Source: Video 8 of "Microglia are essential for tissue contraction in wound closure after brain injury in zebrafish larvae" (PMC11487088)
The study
The authores stab the optic tectum of living zebrafish larvae at 4 days post-fertilisation with a fine metal pin and film how the brain wound changes over the next day, asking what microglia and astrocytic processes do there.

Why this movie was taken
To test the mechanical state of contacts between the two cell types. In an injured, otherwise wild-type Tg(her4.3:GFP-F); Tg(mpeg1:mCherry) larva, a contact was targeted with an 800 nm two-photon laser (5 × 1 µm region) about 16–18 h after injury. Membrane GFP (green) labels astrocytic processes; mCherry (red) labels microglia. Each image is a maximum projection of a 10 µm deep stack (1 µm steps), one every 15 s for about 5 min; the printed clock appears to be min:s. Scale bar 10 µm. The file opens with a title card; the last frame shows only red signal, so the channels may be shown in separate passes (unsure). Whether the cut site is marked is not stated.

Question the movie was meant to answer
How, if at all, do the labelled cells change in shape or position after the contact is cut with the laser?

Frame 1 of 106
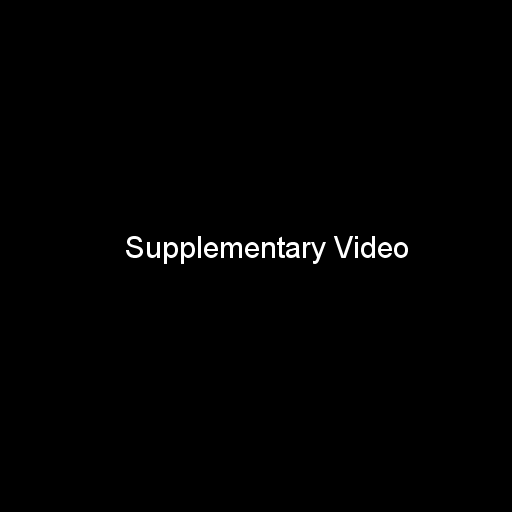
The system is the wounded optic tectum of a larval zebrafish, 16–18 h after a pin stab. Astrocytic processes, outlined by membrane GFP from her4.3, belong to radial-glia-like cells, which in the larval tectum typically keep their somata near the ventricle and send long fibres through the neuropil toward the brain surface. Microglia, filled with mCherry from mpeg1, are the resident phagocytes. From other work, they extend motile, actin-driven branches, migrate to injury and engulf debris. mpeg1 also marks infiltrating macrophages, so some labelled cells near a wound could have come from outside the brain.

The experiment asks whether a contact between the two cell types carries force. If a microglial cell pulls on an astrocytic process, cutting the junction should release stored tension: the freed ends should recoil within seconds, fast at first and then slowing as viscous drag dissipates the energy. A slack contact should barely move. Slower withdrawal over minutes would point more to active retraction or a damage response, and at 15 s sampling the earliest recoil may fall between images.

This opening frame is a title card with no cells in it, so the tissue's state before the cut, including whether the contact is intact, can't yet be judged.

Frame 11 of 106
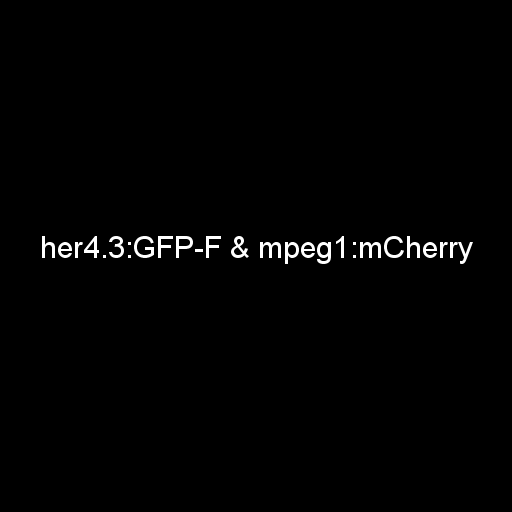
No tissue is visible yet: this second card only names the two reporters, so nothing can be said about the contact or its tension. It does suggest that the coming pass shows both cell types together, which matters because a recoil can only be assigned to one partner if both are seen.

The two reporters will record a cut differently. The "F" in GFP-F most likely means farnesylated, a lipid anchor that holds GFP in the plasma membrane, so even a thin astrocytic process should stay outlined, and a severed one should show as a break or a displaced end. The mCherry, if it is free in the cytoplasm as is usual for this line, fills the microglial body and branches; it would report shape change and retraction, and could leak and dim if the laser tore the microglial membrane. Local loss of either signal without movement could simply be bleaching by the laser.

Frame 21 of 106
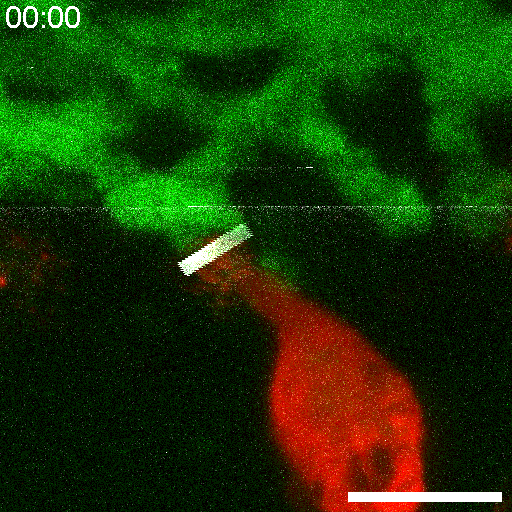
At clock zero a microglial cell reaches the astrocytic meshwork by a single narrow arm with a ragged, mottled end, and the laser is aimed at that junction. The strip across the arm's end measures about 5 × 1 µm, matching the cut region, and it is equally bright in every channel, so it is probably light from the laser scan itself or a drawn mark, not cell signal. It hides the interface, so whether the contact is still whole can't be judged.

The mpeg1:mCherry body, about 10 µm wide, narrows to a neck of 2–3 µm pointing at a GFP-rich astrocytic bulge that projects from the meshwork into a largely GFP-free area, probably the wound. A little GFP also lies along the neck, perhaps astrocytic membrane the microglia holds. This stretched geometry fits a cell pulling on its partner, but a slack, polarised protrusion could look the same. Dark holes in the body are probably phagosomes or other vacuoles. No recoil can be read yet.

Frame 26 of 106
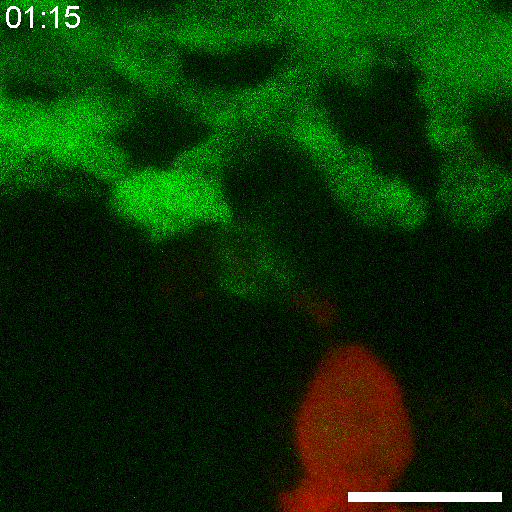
The cut contact releases the microglial cell: by the first image after the laser, 15 s later, its arm is gone and its blunt front lies about 8.6 µm from the target, then slips back another 1.4 µm by 0:45 and stops. Fast-then-slow movement, with the body narrowing into an ovoid, fits recoil of a cell stretched under tension. Damage-triggered contraction, or mCherry leaking from a severed arm, could contribute; much of the sudden mCherry dimming probably reflects changed imaging conditions.

The astrocytic bulge barely shifts, its nearest corner withdrawing by about 1 µm, so the meshwork is probably better anchored or stiffer than the microglia. The faint GFP patch stays near the old neck, and a very dim mCherry body about 3 × 4.5 µm stays with it. It has far more mCherry relative to GFP than the bulge does, so it isn't simple bleed-through. It may be the severed arm end still holding astrocytic membrane, though laser-made autofluorescence is possible.

At 0:15 a single mCherry bead lies between this remnant and the microglial front. A thin thread leaves the front along that line at 0:45, and by 1:15 it swells toward the patch. It may be a surviving neck refilling with mCherry, a new actin-driven probe or a bleb.

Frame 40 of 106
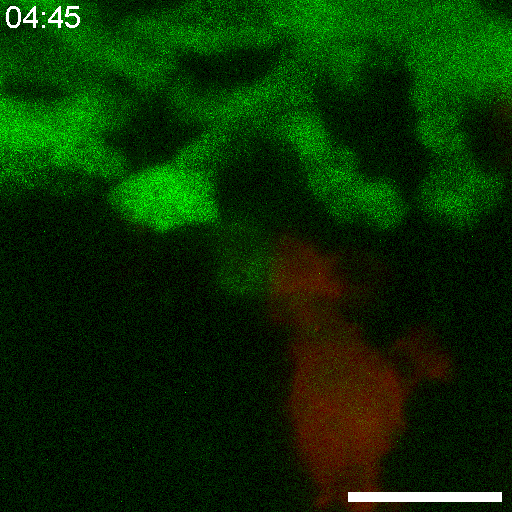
The released microglial cell is alive and motile, and it is regrowing toward its former partner. Its thin front extension thickens into a broad, ruffled arm that jumps forward by almost 3 µm between 2:15 and 2:30, reaching the faint GFP patch, and runs alongside it from 3:00, roughly 7 µm ahead of where the body's front lay at 1:15. The arm then narrows and draws back by about 1 µm before extending again by 4:15, and it stays about 4 µm short of the laser target. Irregular side protrusions also come and go: near the rear from 1:30 to 2:45, as a hooked ruffle on the opposite flank from 3:00, and by 4:15 as a loop around a dark hollow on the first side, perhaps a ruffle or cup. This turnover suggests actin-driven probing and makes a simple bleb less likely, though a surviving neck could have guided the arm.

The astrocytic bulge does not chase the cell. Its nearest corner draws back about 1 µm, and the neighbouring strand shifts even more, so slow tissue drift explains this as well as relaxation. The arm abuts the patch only in projection, so renewed adhesion is unproven. Continued mCherry dimming could be bleaching or leakage.

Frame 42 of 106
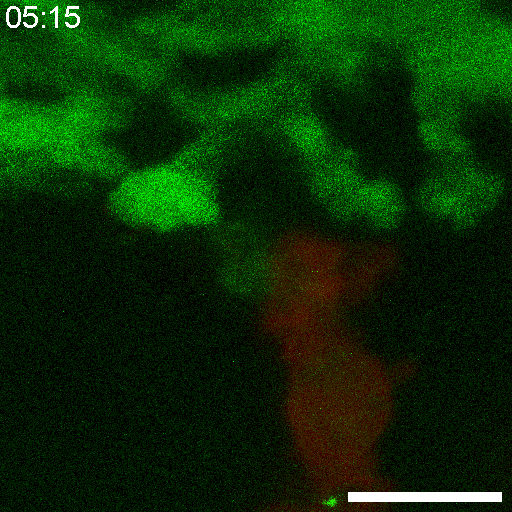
The microglial cell is redistributing its protrusions, pulling in at the flank while its regrown arm spreads sideways. The flank loop shrinks to a short stub within 15 s and holds no visible cargo, which favours a transient ruffle over a productive phagocytic cup, though it could have folded out of the stack. Over the same 30 s, a faint lobe fills in on the arm's side away from the GFP patch, extending to about 4 µm, and a smaller bulge pushes out just behind the patch. The arm's tip hardly advances, so the cell is probably exploring the space beside the wound edge with actin-driven protrusions, not homing straight back to the cut site.

The astrocytic bulge and its neighbours hold their shape and position, so five minutes after the cut there is still no delayed astrocytic retraction. That fits the idea that most of the released movement was microglial. The arm still only abuts the patch in projection, so re-attachment remains unproven.

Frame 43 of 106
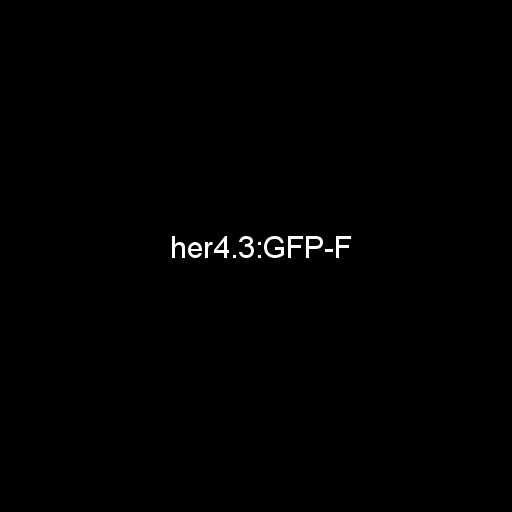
The system has not changed here. The two-cell pass ends at 5:15 with the microglial arm still beside the faint GFP patch, and this card announces a view of the astrocytic membranes alone, probably a replay of the same five minutes, so anything it shows should not be counted as a second event.

The astrocytic side is where the mechanics are least settled. If the bulge carried part of the load, its corner facing the cut should jump within the first 15 s, more than neighbouring processes do; a slow shift shared by all of them would be tissue drift. The faint patch also matters: at 5:15 dim GFP seems to run from it to the bulge's near corner, so it may be a thin astrocytic extension that survived the cut, or a severed piece lying close by. If it is still attached, the microglia may have been released without the astrocytic process being fully cut.

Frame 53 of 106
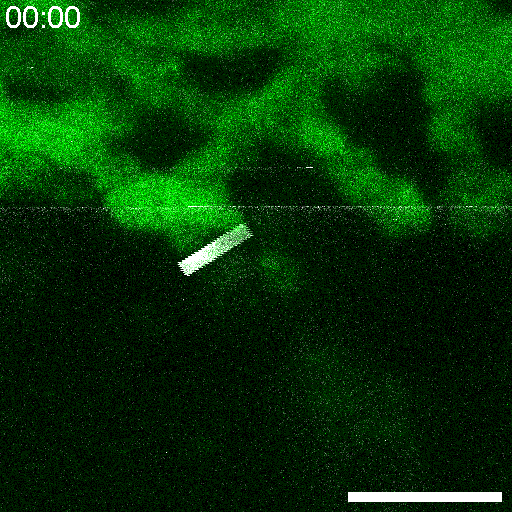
At the moment of the cut, the astrocytic membranes form a branched network, and the targeted bulge is a node within it, not a free-hanging fibre. The bulge, about 8 µm wide, joins the meshwork through at least two GFP-rich struts that diverge around an unlabelled gap roughly 5 µm across, probably an unlabelled cell such as a neuron. If these struts bear load, pull on the bulge would be shared across the network, which could explain why it barely moved when the microglia sprang back.

The bulge's edge tapers toward the laser strip, as a pulled process might, but resting shape alone can't prove tension. The faint GFP patch already lies about 2 µm beyond the strip, so it wasn't carried there by later recoil. Only dim signal lies between it and the bulge, leaving a thin tether or a separate fragment both possible. Weak GFP over the microglial body could be engulfed membrane, autofluorescence or bleed-through.

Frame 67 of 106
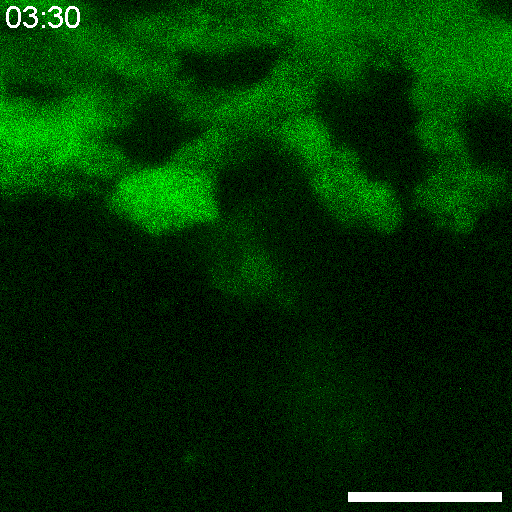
The astrocytic network deforms slowly after the cut instead of snapping back, so the membrane-only view gives little sign of a strained bulge, unless it was too firmly anchored to recoil. In the first 15 s the bulge moves only about 0.15 µm, the same small step as meshwork far from the cut. Its cut-facing corner then creeps by roughly 1.5–2 µm by 3:30, though the bulge as a whole moves only about 0.8 µm, and the tip of the neighbouring uncut strand swings toward the bulge by about 2 µm. Deeper meshwork moves about 0.6 µm, so my "tissue drift" is better read as slow, uneven deformation of the wound edge, perhaps from tissue relaxation or continuing wound remodelling.

One change is more local: the bulge's pointed, cut-facing margin draws in by up to about 1 µm, mostly by 1:30, leaving it compact and blunt. This could be weak elastic relaxation, active membrane retraction or partial laser ablation.

The faint GFP patch is already broader by 0:15, with two lobes, and it stays nearly in place while the bulge's corner draws away from it. That makes a taut tether less likely, but dim haze still links them. GFP over the microglial body hardly falls, so it isn't mainly mCherry bleed-through.

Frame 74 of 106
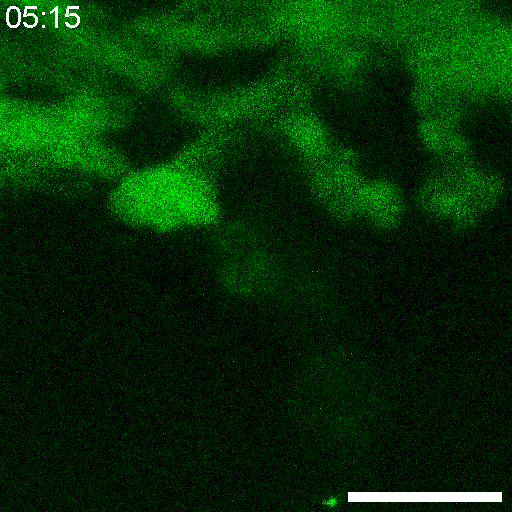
The astrocytic network has settled, and its slow creep after the cut has largely stopped. The bulge's cut-facing corner holds its position from 3:30 to 5:15, and its struts still frame the same unlabelled gap. The neighbouring uncut strand shifts by less than about 0.5 µm and becomes slightly blunter at its tip. Movement that slows and levels off fits passive tissue relaxation better than the continuing wound remodelling I suggested, though five minutes is short. The bulge neither retracts later nor extends a new process toward the microglial cell.

The faint GFP patch is the exception. It loses its ragged far end and brighter core, becoming a dimmer, rounder body about 4 µm across by 4:30–5:15. It may be a severed astrocytic fragment rounding up, or membrane reshaped by the microglial arm that lay alongside it in the two-cell view. Because dim signal still reaches the bulge's corner, a surviving tether isn't excluded, and engulfment can't be judged without mCherry.

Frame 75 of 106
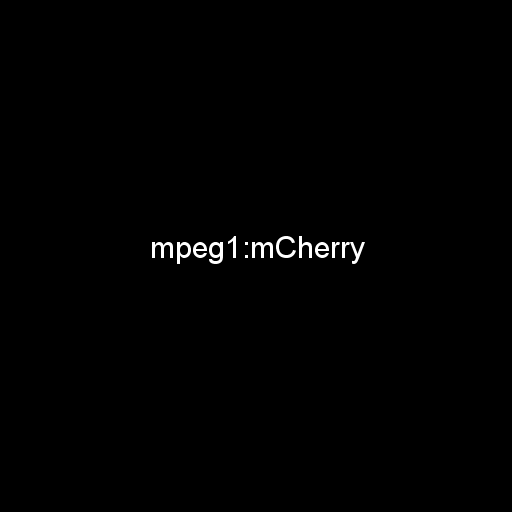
The system shows nothing new here: this card closes the astrocytic pass at 5:15 and announces the microglial signal alone, most likely the same five minutes again, so a recoil seen in it would not be an independent repeat.

The microglial cell made the largest movement, and its cytoplasmic mCherry can help separate the causes. If the cell was stretched and sprang back with its contents intact, its body should widen as the arm shortens, and any dimming should be gradual, as in bleaching. If the laser tore the arm open, mCherry should fall abruptly within the first image or two. If the arm was simply destroyed or bleached, the signal would vanish in place without the body changing shape. A faint thread still running toward the astrocytic bulge would mean a surviving neck, making the later arm a refilling of old membrane, not wholly new growth.

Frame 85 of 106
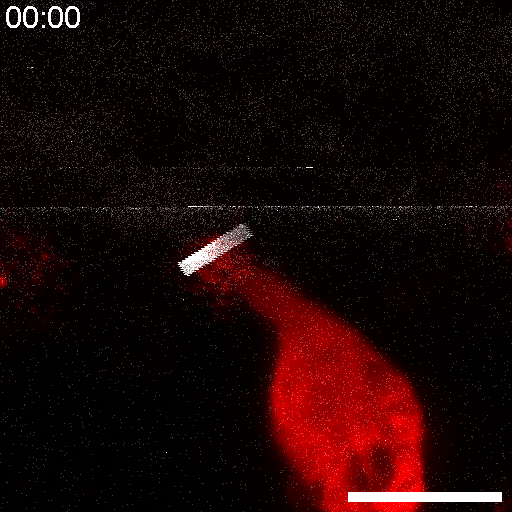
At the moment of the cut, the microglial cell is strongly polarised toward the astrocytic bulge, with its cytoplasm continuous from the roughly 10 µm body into a neck about 3 µm wide. The neck's smooth, straight sides suit a cell drawn out under tension, but also an ordinary actin-supported protrusion. mCherry is dimmer there than in the body, as expected of a thinner compartment, so this dimness isn't leakage.

The arm's last 3–4 µm breaks into mottled, ragged mCherry that reaches the laser strip and perhaps just past it. This could be a ruffled contact zone of fine branches gripping the astrocytic membrane, or an arm already being torn, or moving, as the stack was taken during the cut.

The vacuoles, up to about 2 µm wide, sit toward the rear, fitting a phagocyte that has already taken up material. Recoil can't be judged yet.

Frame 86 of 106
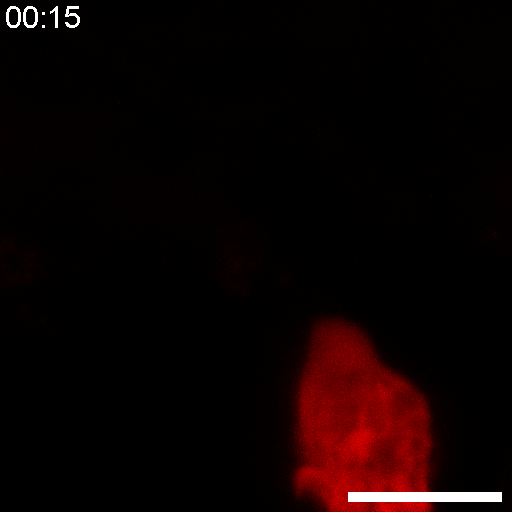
Cutting the contact makes the microglial cell lose its arm and shift its body within 15 s, so the arm wasn't simply bleached in place. The front is now blunt, about 4 µm across and 8.6 µm from the target, and the flank nearest the wound moves back by 1.5–2 µm while the opposite flank shifts less. That fits recoil from tension, though very fast contraction or partial destruction of the arm could look the same at this sampling.

The visible body doesn't widen to take up the arm; it narrows from about 10 to 8.7 µm. Cytoplasm may have moved rearward out of view, where a small bulge appears, or been lost. The body dims by about a fifth, but the faint mCherry-channel signal over the astrocytes falls nearly fourfold in the same step, so imaging conditions changed and leakage remains unproven. In the study's other laser-cut recording, an untargeted neighbour also dims abruptly at the cut.

A compact, very dim mCherry body about 3 × 4.5 µm remains just on the microglial side of the cut, where the ragged arm end had been. It is probably a severed arm tip, though laser-made autofluorescence isn't excluded. A single mCherry bead lies between it and the front. No continuous thread is visible, but the bead keeps a thinned, surviving neck possible.

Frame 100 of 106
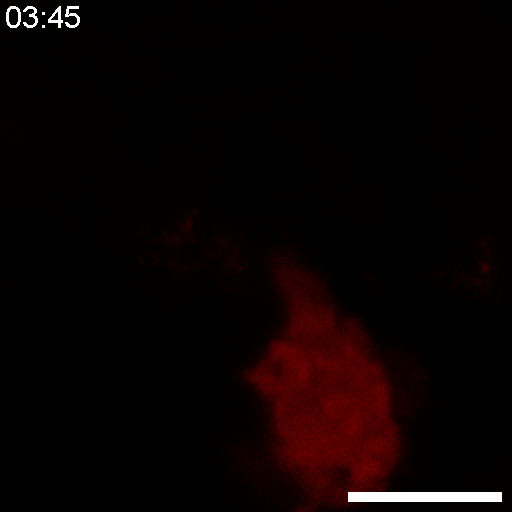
The microglial cell goes through three phases after release: it settles, stays rounded, then becomes protrusive again. Its blunt front slips back another 1.4 µm by 0:45, and by 1:30 the shoulder is gone, leaving a smooth ovoid about 7 µm wide. Cortical actomyosin probably drives this rounding, which follows the fast recoil.

A hair-thin mCherry thread leaves the front at 0:45 along the line of the earlier bead, and by 1:30 a narrow stalk carries a swollen tip there. This favours a surviving neck, although a new filopodium would look similar. A protrusion works at the rear flank from 1:30 to 2:45. From 2:30 the whole outline turns ragged, and by 3:00 the arm broadens into lobes while a hooked ruffle forms on the opposite flank; by 3:45 the arm is narrower and the ruffle encloses a hollow. Such coordinated turnover needs a living actin cortex. The body loses about a quarter of its mCherry between 0:15 and 1:15 but is nearly steady from 2:30, an uneven course that could mean bleaching, early leakage that sealed, or partial movement out of the stack.

The dim remnant beside the cut holds its place until at least 1:00, unlike granular flecks of unknown source that wander through the tissue and gather beside it by 1:15, so these flecks shouldn't be mistaken for arm fragments.

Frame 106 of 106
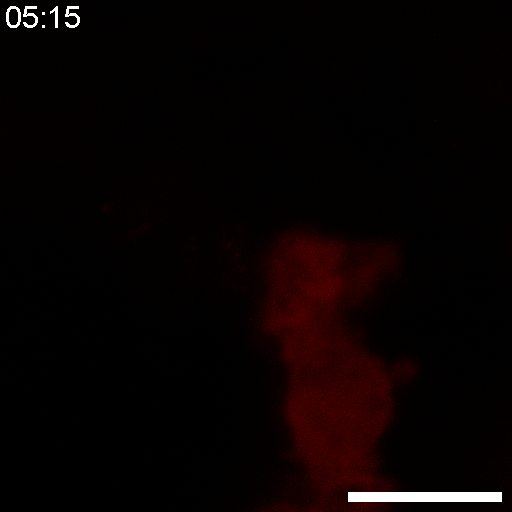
The microglial cell stops spreading effort around its flanks and commits its cytoplasm to the regrown arm. The hooked ruffle flattens by 4:15 while a thin mCherry veil on the opposite flank gains a bright rim, becomes a loop, then collapses to a stub by 5:00. Starting as a sheet and lasting just over a minute with no visible cargo, it fits an actin-driven ruffle.

The arm's tip advances by about 1.5 µm by 4:15 and then almost stops. From 4:30 its end swells instead, and a side lobe follows, making a head nearly 9 µm wide. In the last 30 s the arm gains over a third in mCherry while the body loses nearly as large a share, and the visible total falls by only about an eighth. Cytoplasm is therefore probably being pushed into the arm, perhaps by actomyosin contraction, and the body's late dimming is mostly redistribution, not bleaching. This coordinated remodelling argues against lethal damage.

Overall, the cut produced rapid microglial withdrawal, slight, slow astrocytic movement, then regrowth. That fits a contact under tension whose microglial side is the more deformable, since both partners would bear the same pull. One cell, no control cut shown here and 15 s sampling can't exclude laser-triggered contraction. Re-attachment can't be judged here.

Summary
In this wounded larval tectum, 16–18 h after injury, a microglial cell reaches across a GFP-poor area, probably the wound, to a bulge in the branched astrocytic meshwork. At 0:00 its ragged arm end meets the bulge at the laser target. By 0:15 the arm has gone and the blunt front lies about 8.6 µm from the target, leaving a very dim mCherry remnant beside the cut. The front slips back another 1.4 µm by 0:45, and the body becomes a smooth ovoid by 1:30. That fits release of stored tension, followed by rounding probably driven by cortical actomyosin.

The astrocytic bulge moves only about 0.15 µm in the first 15 s, as does meshwork far from the cut. Its cut-facing corner then creeps by roughly 1.5–2 µm until about 3:30 and stops. A neighbouring uncut strand shifts as far, so much of this is shared tissue movement.

The microglial cell stays alive and motile. A thin thread appears at 0:45, swells by 1:15 and becomes a broad arm from about 2:30, which stays about 4 µm short of the target until late in the movie. Ruffles form and collapse on its flanks, and by 5:15 cytoplasm has shifted from the body into the arm's lobed head.

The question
After the cut, the microglial cell withdraws quickly, rounds up and then extends again, while the astrocytic process moves little and slowly and its cut-facing margin becomes blunter. The movie answers the descriptive question clearly for this one contact: frames 21–26 and 85–86 show the microglial withdrawal, 53–74 the astrocytic response, and 86–106 the rounding and regrowth.

It answers the mechanical question only partly. Fast-then-slow withdrawal fits a contact under tension, but 15 s sampling misses the initial recoil, and laser-triggered contraction or partial destruction of the arm could look similar. The study's faster single-plane cut (Video 9, 0.65 s per frame) helps: there a remaining microglial strand pulls back about 2 µm over some 6 s, fastest at first, then re-extends from about 15 s on that movie's clock. No intact pre-cut image or control cut is shown here, and the three passes show one event.

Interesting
1. The microglial arm regrows within minutes, along the line of its first thread. A bead on that line at 0:15 makes a surviving tether plausible, but new actin-driven growth toward a damage signal is possible too. Regrowth is certain, its mechanism is not. Membrane-labelled microglia, an F-actin reporter and cuts beside the contact, with ATP–P2Y12 signalling blocked, would separate these.

2. The partners respond unequally. Both bear the same pull at a contact, so the bulge must be stiffer or better anchored, perhaps through its struts, unless damage to the microglia exaggerates the difference. I am confident of the asymmetry, and less of its cause. Subsecond imaging, cuts through the struts and myosin inhibition would test it.

3. A faint GFP patch about 2 µm beyond the cut coincides with the dim mCherry remnant from 0:15, then loses nearly half its GFP after 2:45, beside the new arm, while the bulge hardly dims. It could be astrocytic membrane held by a severed microglial tip, a still-tethered extension or membrane being taken up by the microglia. Confidence is low. Higher-resolution single-plane imaging, photoconvertible astrocytic membrane and a phagosome marker would help.

